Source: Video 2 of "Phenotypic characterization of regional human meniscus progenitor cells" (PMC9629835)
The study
The authors isolate cells from the avascular and vascular regions of human knee meniscus, and from articular cartilage of the same donors, by brief (20 min) selective adhesion to fibronectin-coated wells, and compare them with unselected mixed cells from the same tissues.

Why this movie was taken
It is one of three representative colony videos (donor 3), one per cell type. The printed label "PChs" means chondroprogenitors, the fibronectin-selected cells from femoral condyle cartilage. They were seeded at low density (100 cells/cm2) in six-well plates in medium with 10% serum and ascorbic acid, and imaging began after 3 days of culture. Single-panel, label-free phase contrast on a Cell-IQ live imaging platform; no fluorescent markers. The methods state one image every 30 min for 48 h, but no clock or scale bar is visible, and the frame count does not clearly match that, so the exact time span of this file is unsure. The Cell-IQ logo is an overlay.

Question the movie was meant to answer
How do the cells of a single colony behave over time, and does the number of cells in it change?

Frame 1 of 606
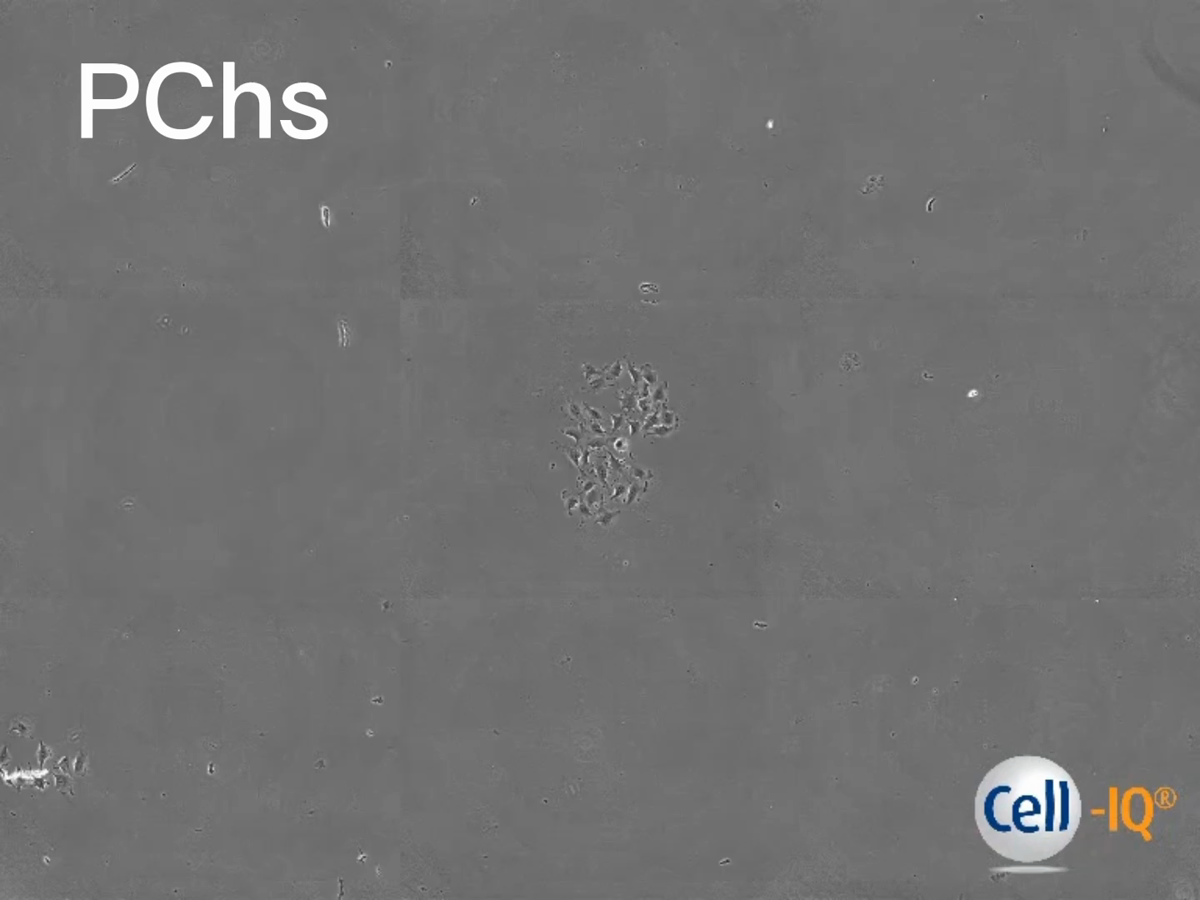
Chondroprogenitors from femoral condyle cartilage are growing here as isolated colonies on plastic. They were selected because they attach quickly to fibronectin, a trait usually linked to α5β1 integrin. In cartilage, chondrocytes sit apart in dense matrix and rarely divide; freed from it and given serum, such cells typically spread, crawl by actin-driven protrusion and re-enter the cell cycle. Sparse seeding keeps families of cells apart, so the movie can test whether a colony gains cells by division, and whether daughters stay together or disperse.

The central colony is already established, with roughly 35 to 40 small, spread, polygonal or short-spindle cells. Gaps separate many of them, so they form a loose, irregular patch rather than a tight sheet, with open plastic all around and little crowding to restrain growth. If one founder made them all in three days, about five doublings were needed, at roughly 14 hours each; that is fast, so several founders or a longer culture are possible. One cell near the middle is round and phase-bright, probably detaching to divide, though a dying cell could look the same until daughters appear. A smaller group sits at the field's edge beside a bright streak, probably debris, and could later complicate counts if the groups meet.

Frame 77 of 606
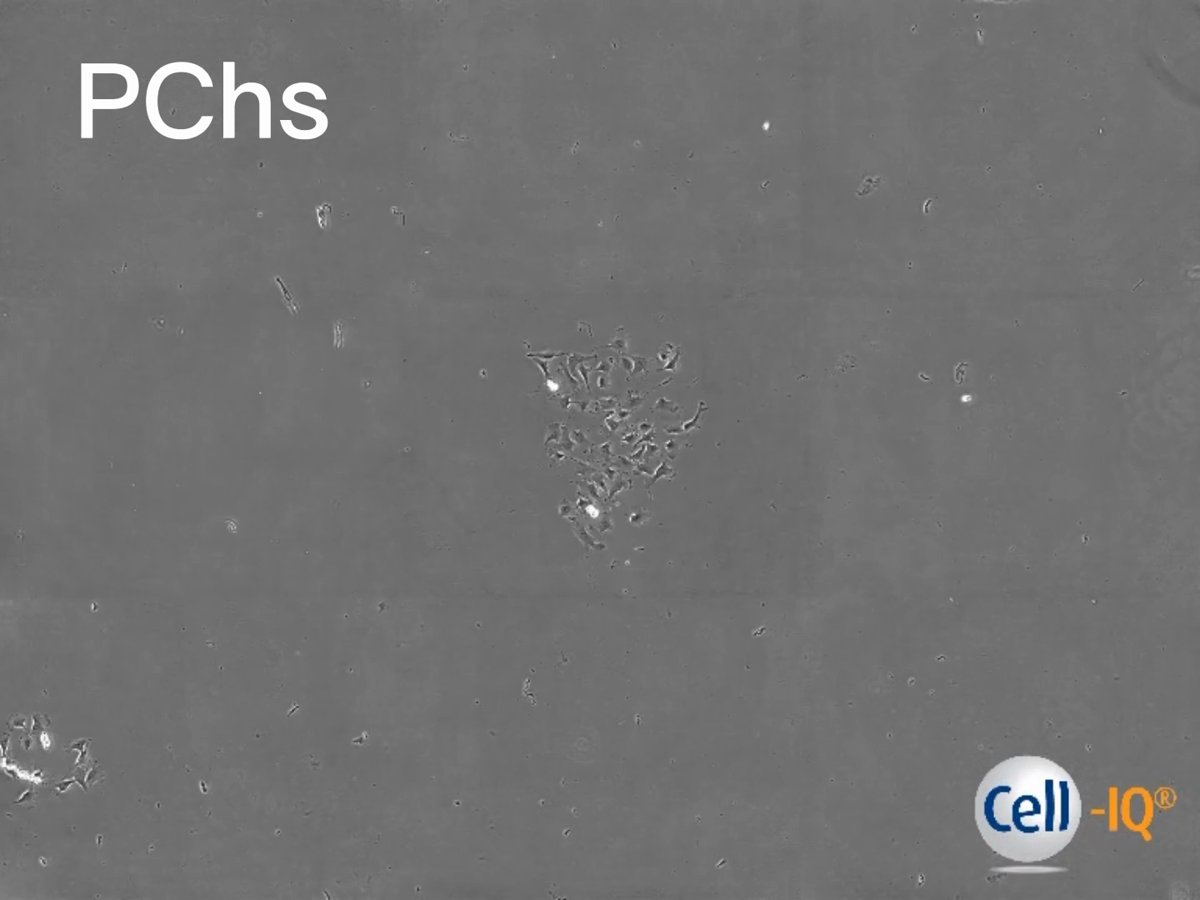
The colony is proliferating and spreading as loosely connected, individually crawling cells. The round central cell divides at once: within about six frames it becomes a bright pair and then two small cells that flatten, so its rounding was mitosis and not death. More cells then round up for short spells at scattered sites, one or two at a time at first, then, after a quiet spell, about four at once late in the interval, and two bright pairs now resemble daughters finishing cytokinesis. Rounding fits mitosis, when cells loosen their adhesions and stiffen the cortex. The colony now seems to hold about 45 to 55 cells, a modest gain because overlap makes counts rough.

The patch's outline has grown about 1.7-fold, more than cell number, so migration must contribute. Edge cells stretch outward while internal gaps open and close, yet most relatives stay together. The smaller group likewise fans away from the streak; one of its cells has just rounded and split, and another is bright and oval, probably dividing.

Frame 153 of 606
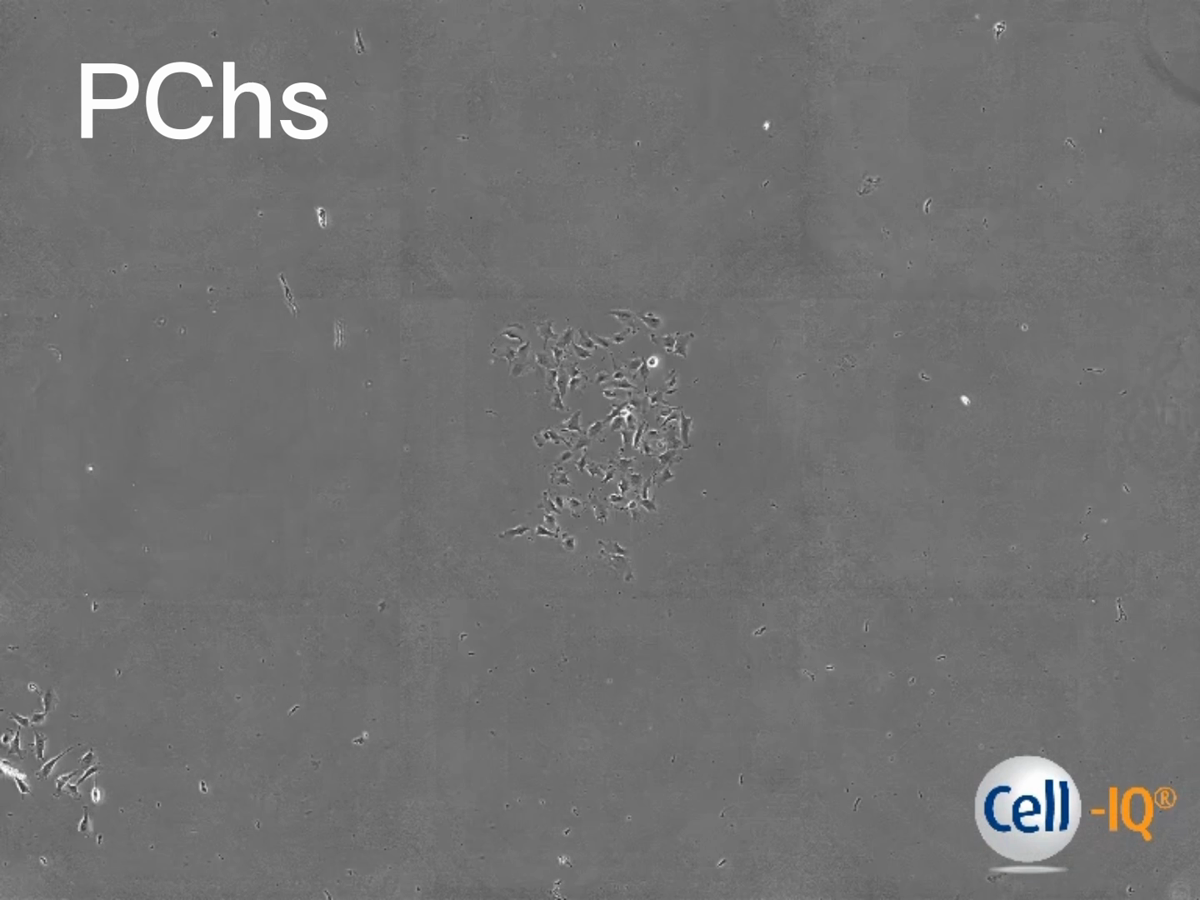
The colony is still gaining cells, and division now looks like the main source. Phase-bright round cells keep appearing at new sites, in the interior as well as at the rim, sometimes as close pairs. Those seen earlier are gone by later views and no corpses build up, as expected if each cell rounds for mitosis and its daughters respread. I estimate 65 to 80 cells, up from about 50. The scattered timing suggests the cells are not dividing in step.

The colony's span grew less than before, so new cells are partly filling the patch. Cells keep crawling, pushing out two opposite corners while the flank between them stays indented and another side barely advances. Contacts are probably weak and remade often, yet few cells leave.

The smaller group also looks larger, and many of its cells are now spindle-shaped. One has rounded up with a thin strand reaching a neighbour, probably a retraction fibre left by a mitotic cell.

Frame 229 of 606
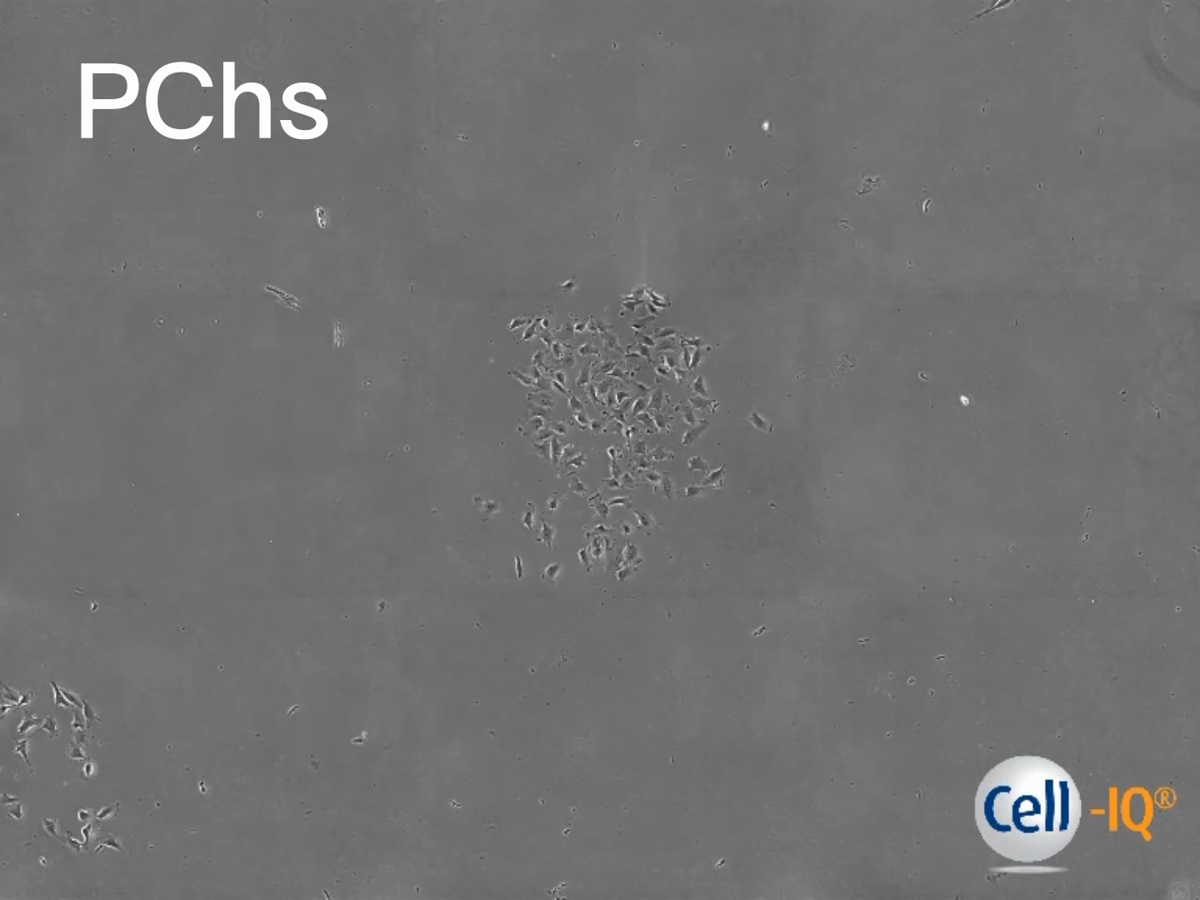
The colony went through a cluster of probable divisions and is now mostly spread and crawling. Rounding built up to about six or seven cells at once near the middle of the interval, at the rim and inside; it then fell almost to nothing, recovered to a few cells, and has stopped again, with spread cells in their place and no corpses accumulating. I estimate 90 to 110 cells, up from 65 to 80. This burst and lull weakens my earlier view that timing is simply scattered: close relatives may share partly aligned cell cycles, though with so few cells chance could do the same.

Cells have moved into the indented flank, making the patch rounder, while a looser fringe and a few stragglers extend outward. Motile cells moving into free space, perhaps helped by contact inhibition of locomotion, would do this.

The smaller group also divides several times and disperses more strongly, leaving an open centre and two loose clusters, with an oval cell possibly rounding for division. The bright streak slid steadily out past the field's edge while the cells stayed, supporting its reading as debris.

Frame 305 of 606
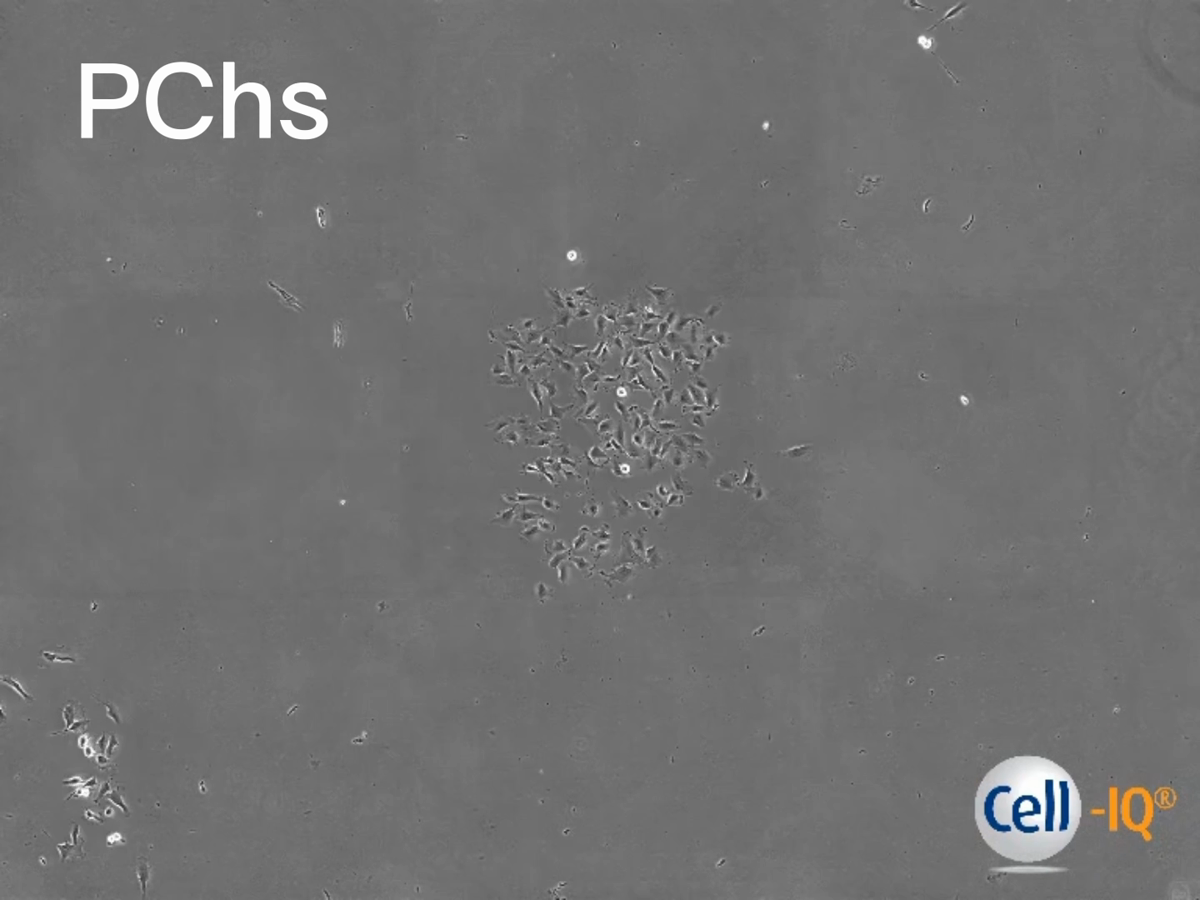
The colony is still proliferating, and one division can now be followed to its daughters. A straggler beside the main patch became a bright pair, and two spread cells then stood in its place next to another straggler. This supports reading rounding as mitosis, and shows that cells that have left the patch keep cycling. Another outlier beyond the rim has just rounded up.

Rounding recurred throughout the interval, in roughly two to seven cells at a time, both inside and at the rim. That weakens my suggestion of a burst and lull: the cycles are probably only loosely aligned, if at all. I estimate 120 to 145 cells, up from 90 to 110. The patch's outline grew by about a fifth while cell number rose by about a quarter, so outward crawling nearly keeps pace with division, average density changes little, and crowding is not yet visibly stopping division.

The smaller group did not keep dispersing: its cells crawled into the open centre, joining the two clusters into a loose band. Several of its cells are now round or paired, probably dividing close together in time.

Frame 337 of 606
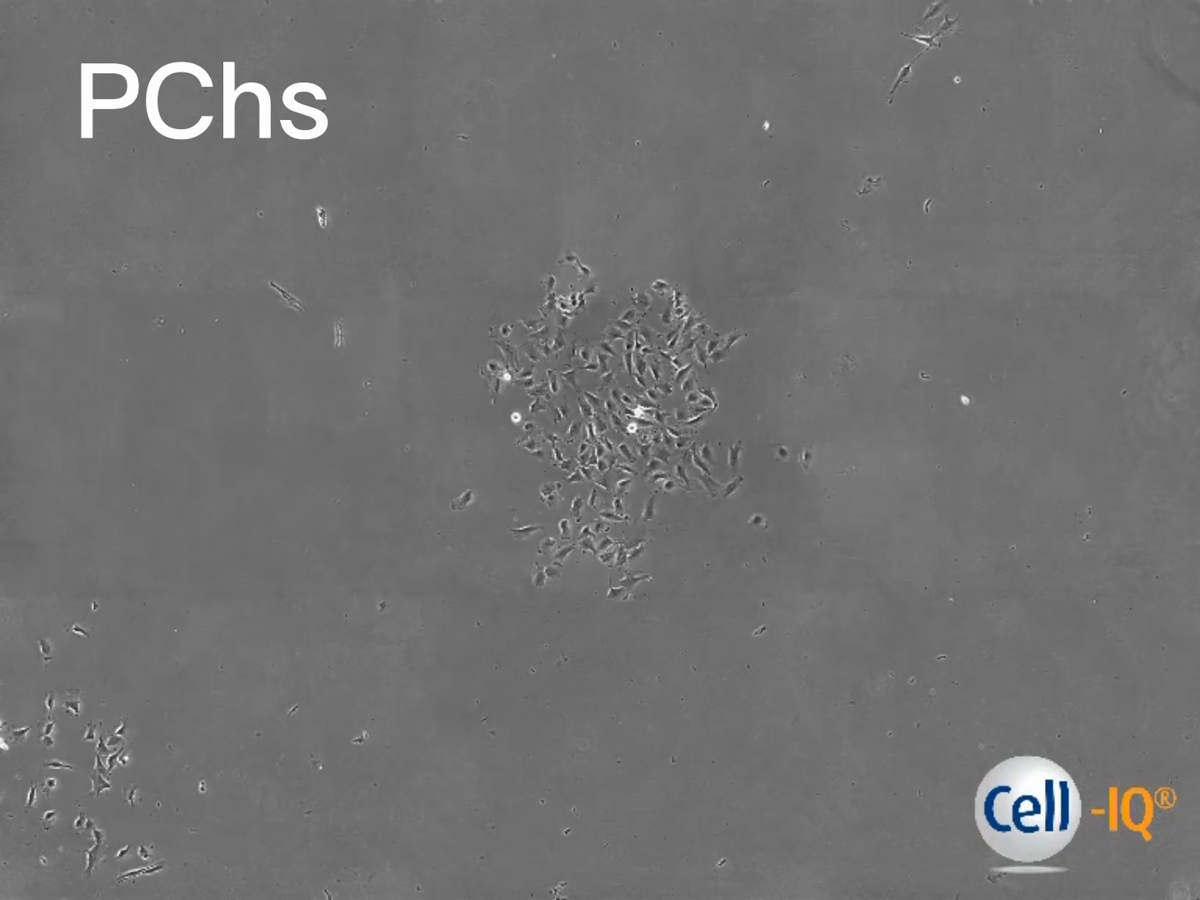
The colony keeps dividing at a steady pace, and the outlier that had just rounded beyond the rim has now completed mitosis. It split into a bright pair almost at once, and two spread cells stood there within about eight frames. Cells at the nearby rim rounded and respread too, and together they built a new, loose lobe, so a separated cell's offspring can rejoin the patch. On the right flank, a spindle-shaped straggler rounded, paired and was replaced by two cells in the same way. Other cells rounded at changing sites, about three to six at a time, without leaving corpses. I estimate 130 to 160 cells.

If the file spans 48 h, division from rounding to flattening takes well under an hour, normal for mitosis. Crawling cells partly closed the gap above the lower lobe, while two single cells left in opposite directions.

In the smaller group, nearly all the rounded cells respread within a short time, supporting closely timed divisions there. The resulting cells then moved apart, so the loose band is dispersing again: close daughters probably adhere only weakly.

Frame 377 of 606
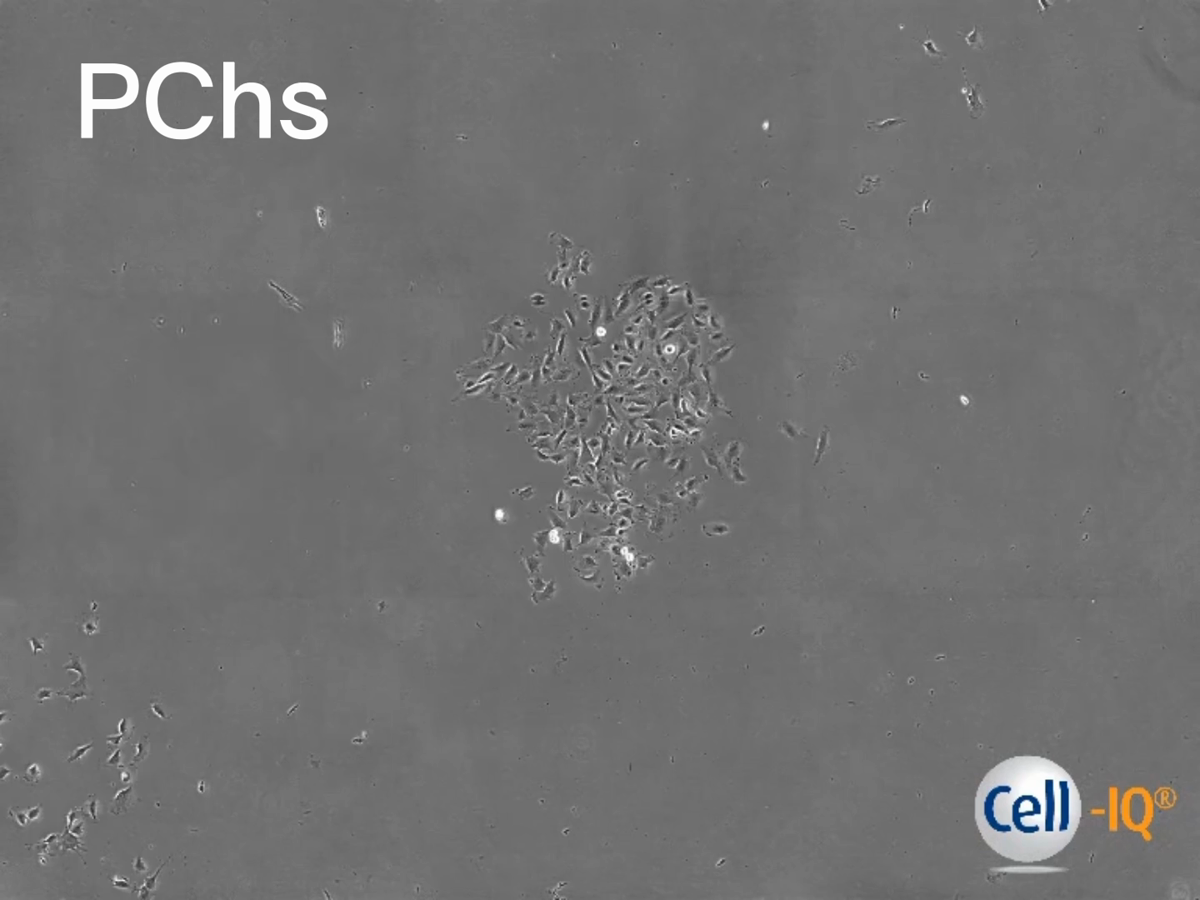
The colony is still proliferating without any visible slowing, and divisions continue inside it, at the rim and in separated cells. About three to eight cells are round at once, and none leaves a lasting corpse. Two neighbours in the upper interior rounded together, and a row of small cells soon lay at that site, suggesting that close relatives can divide nearly in step even though the colony as a whole does not. I estimate 145 to 180 cells.

A rim cell rounded on the left flank and small spread cells replaced it; elongated cells there now point outward, so division and crawling together push that corner forward. The straggler on the lower flank crawled, then rounded. Cells have packed the bridge to the lower lobe, while the upper lobe has nearly separated, consistent with weak, remade contacts.

The lower-left group remains scattered. Cells near the upper-right edge also fan apart as singles, so dispersal is not confined to one group, though some may have entered from outside the field.

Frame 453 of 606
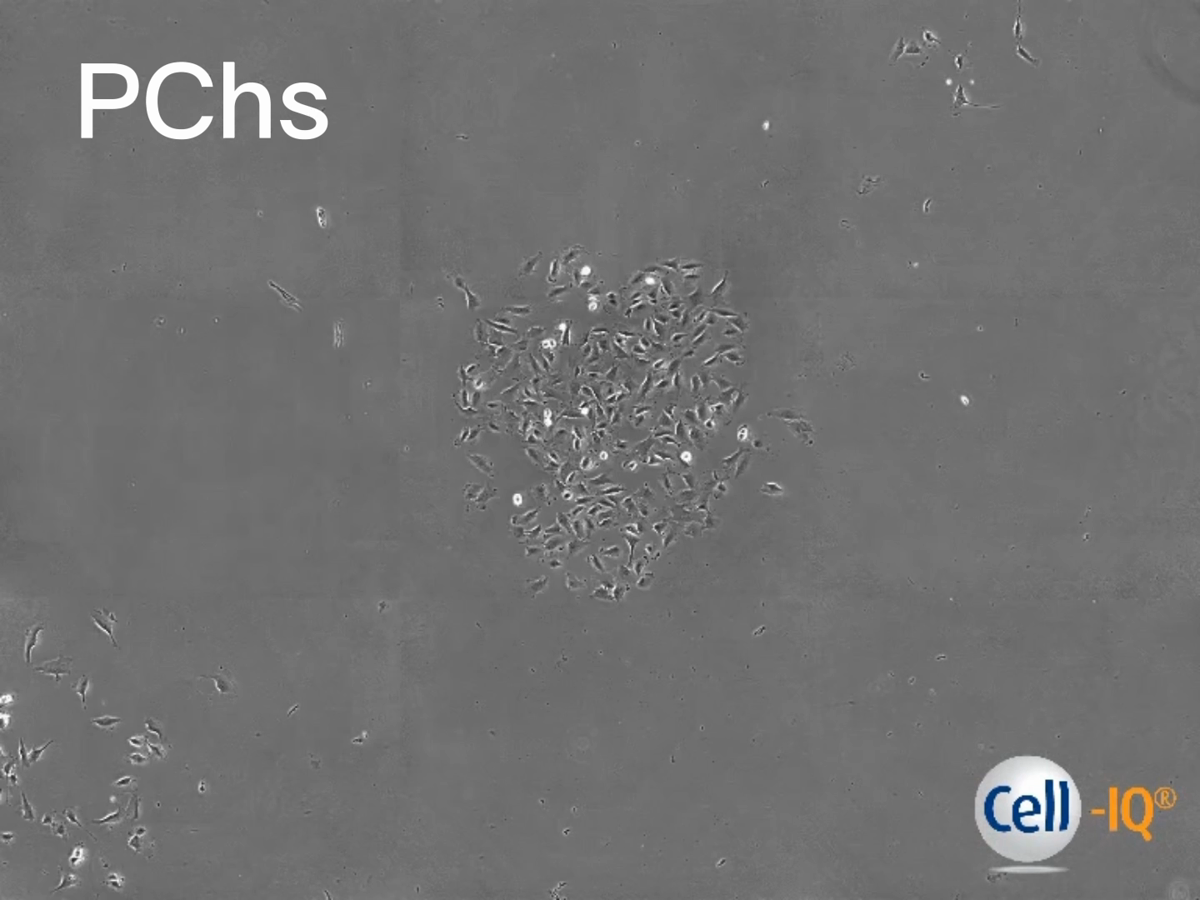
The colony is still proliferating, with mitosis rising and falling. About eight to ten cells are round a third of the way through, only about three later on, and roughly ten now, several of them paired like fresh daughters. I estimate 175 to 220 cells, so part of the rise reflects a larger dividing population. If the file spans 48 h, growth since the start implies a doubling time near 15 hours, close to my first estimate of about 14 hours for a single founder.

The bright straggler off the lower-left flank did divide, but unevenly: one daughter flattened while the other probably stayed round on or beside it for about 16 frames, drifting with it to the flank before it respread. A straggler off the upper-left rim rounded, split within two frames, and became two elongated cells end to end, probably its daughters crawling apart. Cells filled the indented left flank and loosened the dense interior, making the colony rounder. The upper lobe, which I had called nearly separated, has rejoined it.

In the lower-left group, cells briefly clustered, then dispersed as spindles around an open centre, again suggesting weak adhesion. Bright pairs at its edge are probably dividing.

